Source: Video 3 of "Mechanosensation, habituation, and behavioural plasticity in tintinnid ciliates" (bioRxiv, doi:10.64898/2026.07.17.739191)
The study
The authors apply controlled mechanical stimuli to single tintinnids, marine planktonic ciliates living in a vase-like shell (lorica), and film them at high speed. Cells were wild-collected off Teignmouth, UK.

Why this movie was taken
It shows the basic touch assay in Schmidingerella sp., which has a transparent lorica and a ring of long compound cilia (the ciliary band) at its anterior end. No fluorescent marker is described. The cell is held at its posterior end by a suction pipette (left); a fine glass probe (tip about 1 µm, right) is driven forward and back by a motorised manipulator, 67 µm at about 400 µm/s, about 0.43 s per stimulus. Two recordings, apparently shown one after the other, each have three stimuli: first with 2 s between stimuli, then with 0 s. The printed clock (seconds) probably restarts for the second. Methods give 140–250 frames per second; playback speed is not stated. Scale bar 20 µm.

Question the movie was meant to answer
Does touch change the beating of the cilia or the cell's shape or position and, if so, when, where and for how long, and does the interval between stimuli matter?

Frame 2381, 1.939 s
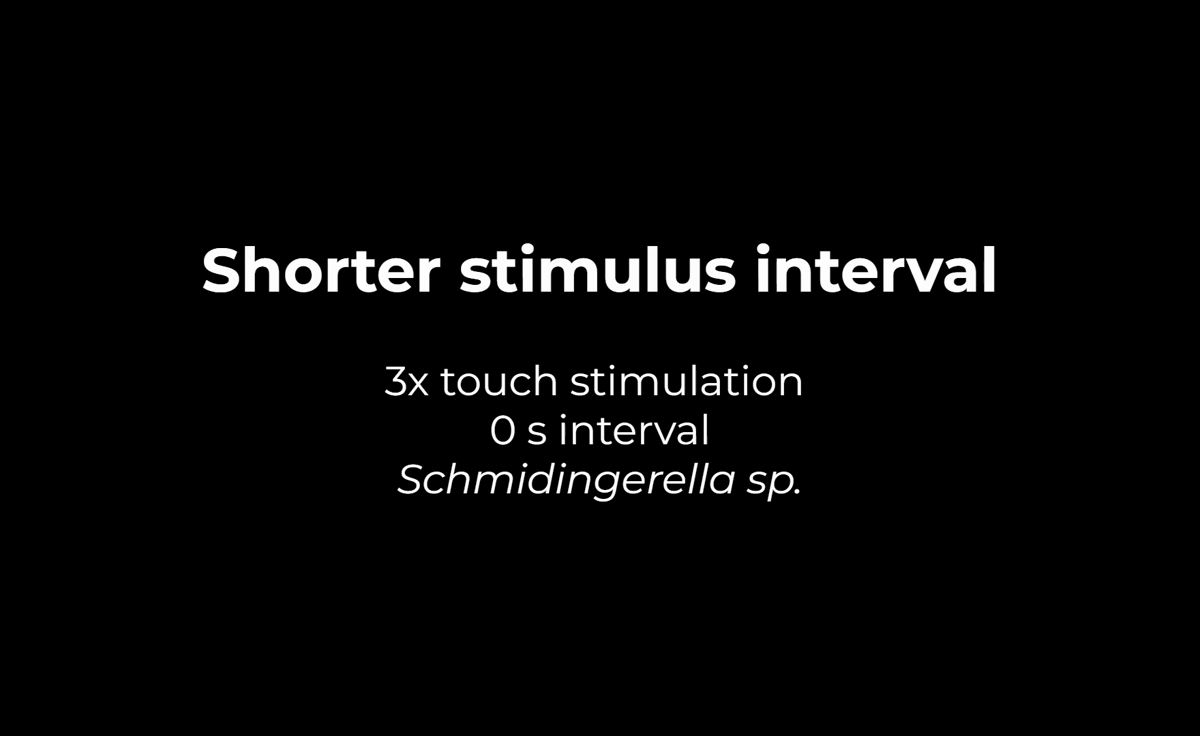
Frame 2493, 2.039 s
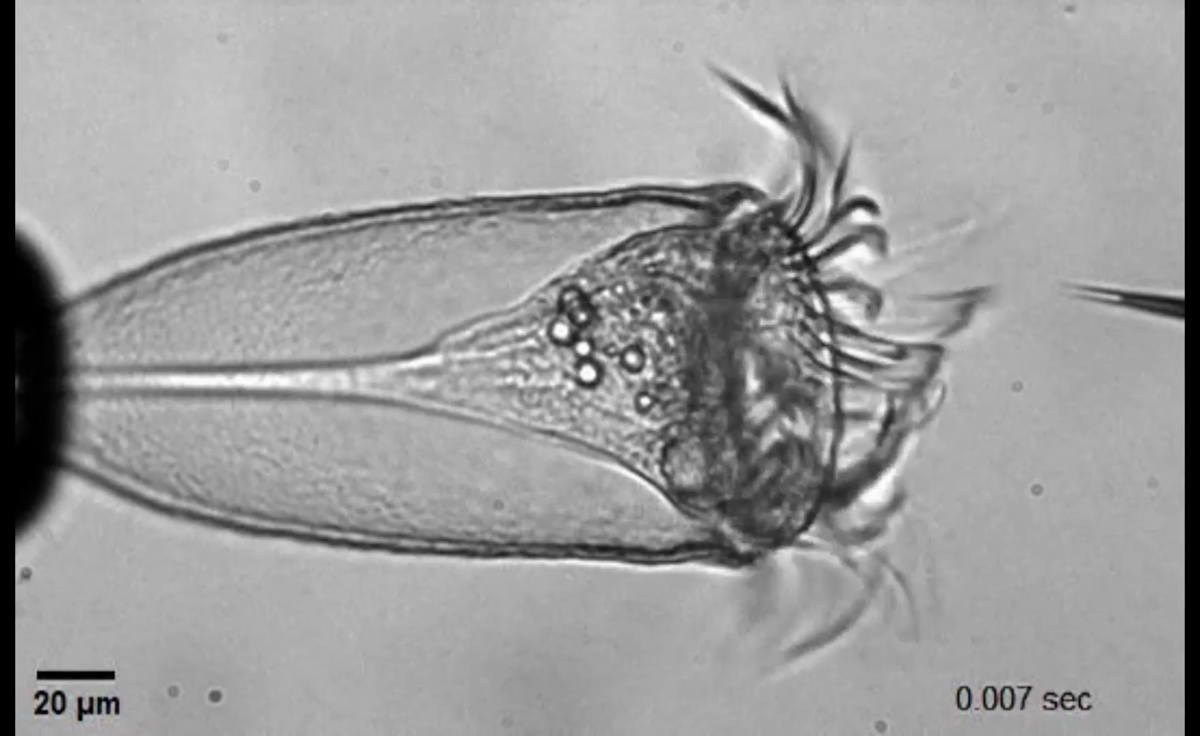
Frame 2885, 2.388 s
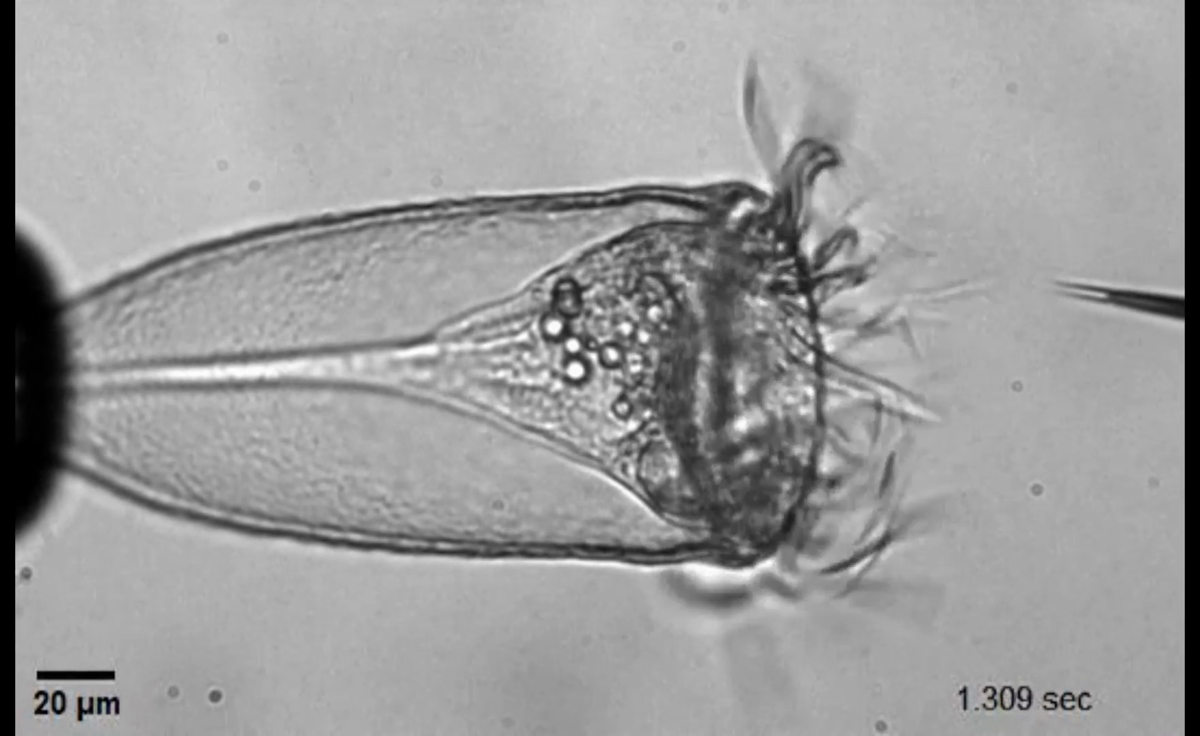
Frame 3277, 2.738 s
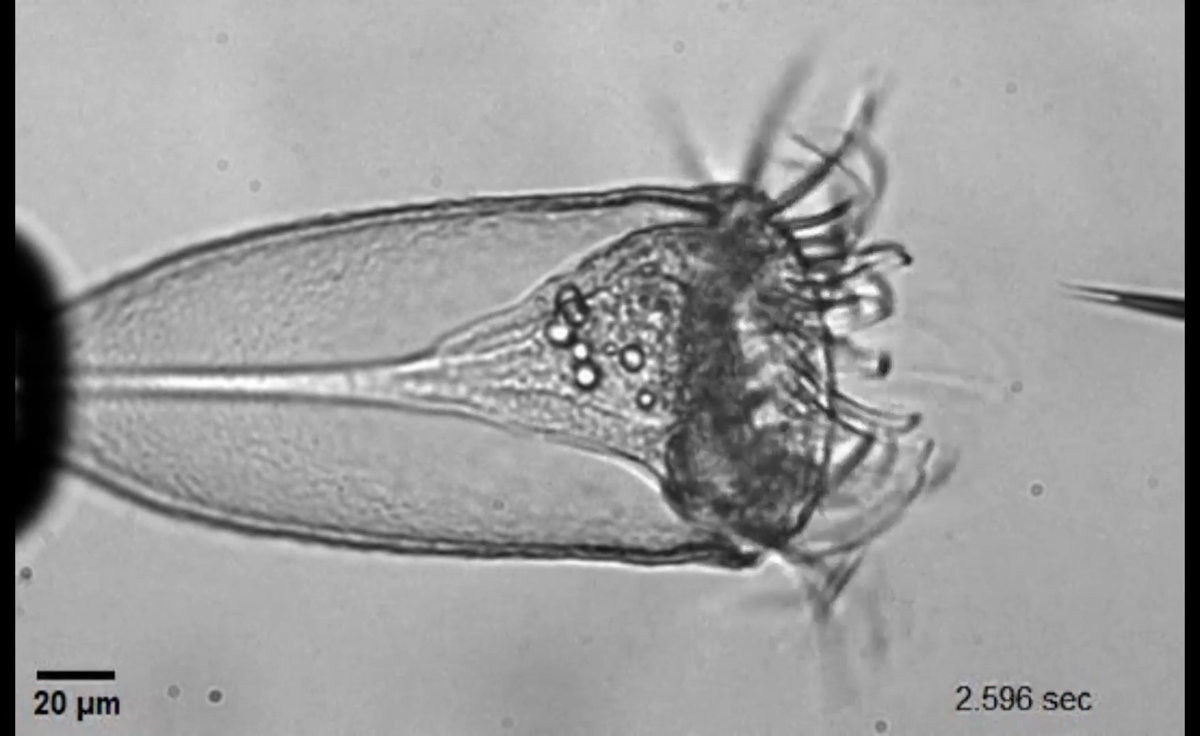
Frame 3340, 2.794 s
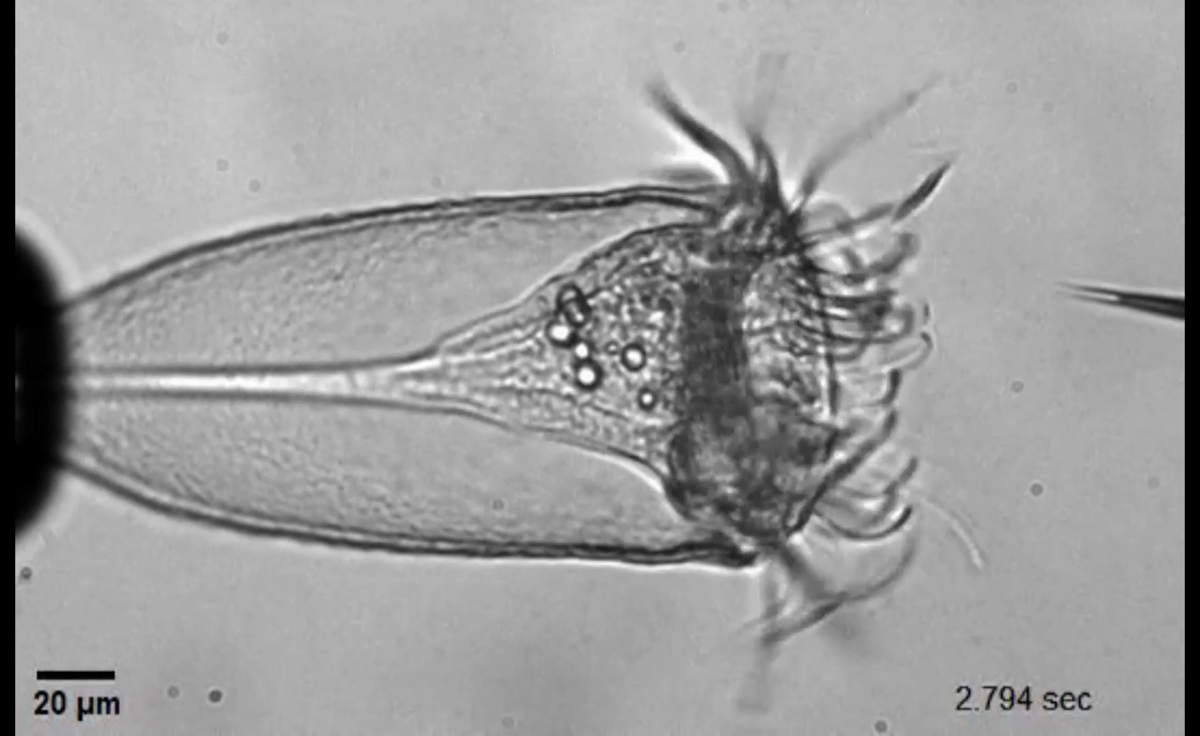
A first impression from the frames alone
Close-spaced touches give one long reversal that ends after the probe leaves. Seen: reversed looping postures persist between contacts (1.309 and 1.351 s, probe withdrawn) and still at 1.924 s, while hooked, graded membranelles have returned by 2.221 s. From the notes, the reversal lasts about 1.4 s and outlasts the last withdrawal by about 0.25 s. Inference: each touch extends a slow cilia-wide state, plausibly residual calcium, so the cell integrates touches over a few tenths of a second.

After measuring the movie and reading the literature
Rapid touches merge into one long cilia reversal
In one filmed shelled ciliate touched three times with almost no pause, the cilia beat backwards without a break for about 1.4 seconds and recovered about a quarter of a second after the probe left; the source paper already reports this, though its own plots show it in only about half of recordings.

What could not be tested comes first: no movie varies the interval in one cell at one site, and none shows calcium. The observation is secure; its cause is not.

In 1 of 1 filmed Schmidingerella recordings without programmed rest, the probe pauses twice for about 0.08 s and the cilia do not recover in either pause. On the half of the band away from the probe, an index comparing each frame with reversed and normal frames switches once to reversal at 0.62 s and once back at 2.03 s: 1.41 s, ending 0.26 s after the last withdrawal. All 18 far-half and whole-band variants of the measurement agree. On the probe's half, 3 of 9 variants fall just below zero in the pauses. In the 2 s recording the method separates 3 of 3 reversals, of 0.55, 0.38 and 0.32 s.

The simplest account is overlap: each touch restarts a response that outlasts the pause. The first spaced touch leaves a tail of 0.26 s, equal to that after the rapid train. The measurements do not all agree with this. Bridging a pause plus the onset delay takes about 0.12-0.16 s, and only 1 of 3 spaced touches leaves that much; the others left 0.08 and 0.02 s. In Video S5, at 2 Hz, tails are 0.07 s or less. That leaves some room for accumulation. Yet the final tail is no longer than the first single one, and the paper's 2.3 Hz trains show shortening rather than build-up. The two recordings also differ in contact site, and the rapid one begins with splayed cilia before any touch. I put overlap at about 60% and accumulation at about 20%. Residual calcium is untested.

The source paper states the finding: a single prolonged reversal in Schmidingerella at zero interval, with slow recovery as the likely reason it differs from Stenosemella (Fig 3B). It also discusses calcium and integration of recent stimulus timing. Its Fig S3B narrows the claim: by my eye about 5 of 11 recordings are continuous, about 3 break between touches two and three, and the rest are weak or unclear. Fig S2 tests contact site, but in one Stenosemella cell. Nearest independent work is in Paramecium, where reversal follows calcium decay (PMC9946239) and repeated collisions lengthen backward swimming (PMC4052044).

Verdict: real in this recording, already in the source paper, not universal in its own data; the integration reading is partly supported at most.

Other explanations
(1) Accumulation: touches lengthen the state beyond a single response (residual calcium or slow channels). For: later spaced tails are too short to bridge the rests, yet both rests are bridged. Against: final tail not longer than the first single one; about 3 of 11 recordings break between touches 2 and 3 and one ends during touch 3, the opposite of build-up; no build-up at 2.3 Hz. About 20%. (2) Altered state before touch 1 (splayed 0.2-0.6 s) or a different contact site makes this cell's response longer than in the first recording. For: visible, unmatched baseline. Against: switch to reversal follows probe entry by 0.04-0.14 s on the far half; the paper finds site has no effect, but Fig S2 shows this in one Stenosemella cell only. About 15%. (3) Push or flow from the probe: far half reversed too, and 0.26 s after withdrawal. About 3%. (4) Aliasing or template artefact: only 3 of 27 variants disagree. About 2%.

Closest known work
The source preprint (opened) reports the result itself; nothing of the observation is left as new. PMC9946239 (passages opened): Paramecium, model fitted to recordings, calcium decay median 130 ms and backward swimming longer with longer stimulus; same principle, different organism and current pulses. PMC4052044 (passages opened): repeated collisions lengthen Paramecium backward swimming; differs in being over seconds and many episodes, not fusion within one reversal. PMC8208649 (passages opened): graded avoiding reaction, no tintinnids. PMC10206458 (search result only): contact-triggered avoiding reactions, often delayed about 150 ms. Two searches found no other tintinnid touch paper.

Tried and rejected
Similarity to normal beating alone could not separate the splayed pre-touch state from reversal; replaced by the two-template index and varied over 27 choices in the 0 s recording. Unsupervised clustering of S5 was too noisy; replaced by leave-one-touch-out templates, which are weak for the end panel and miss the tenth opening touch. Beat frequency not measured: kept frames about 20 ms apart alias a 36-50 Hz beat. S4 index has poor contrast and is only qualitative. The claim that fusion is typical of the species is rejected: about 5 of 11.

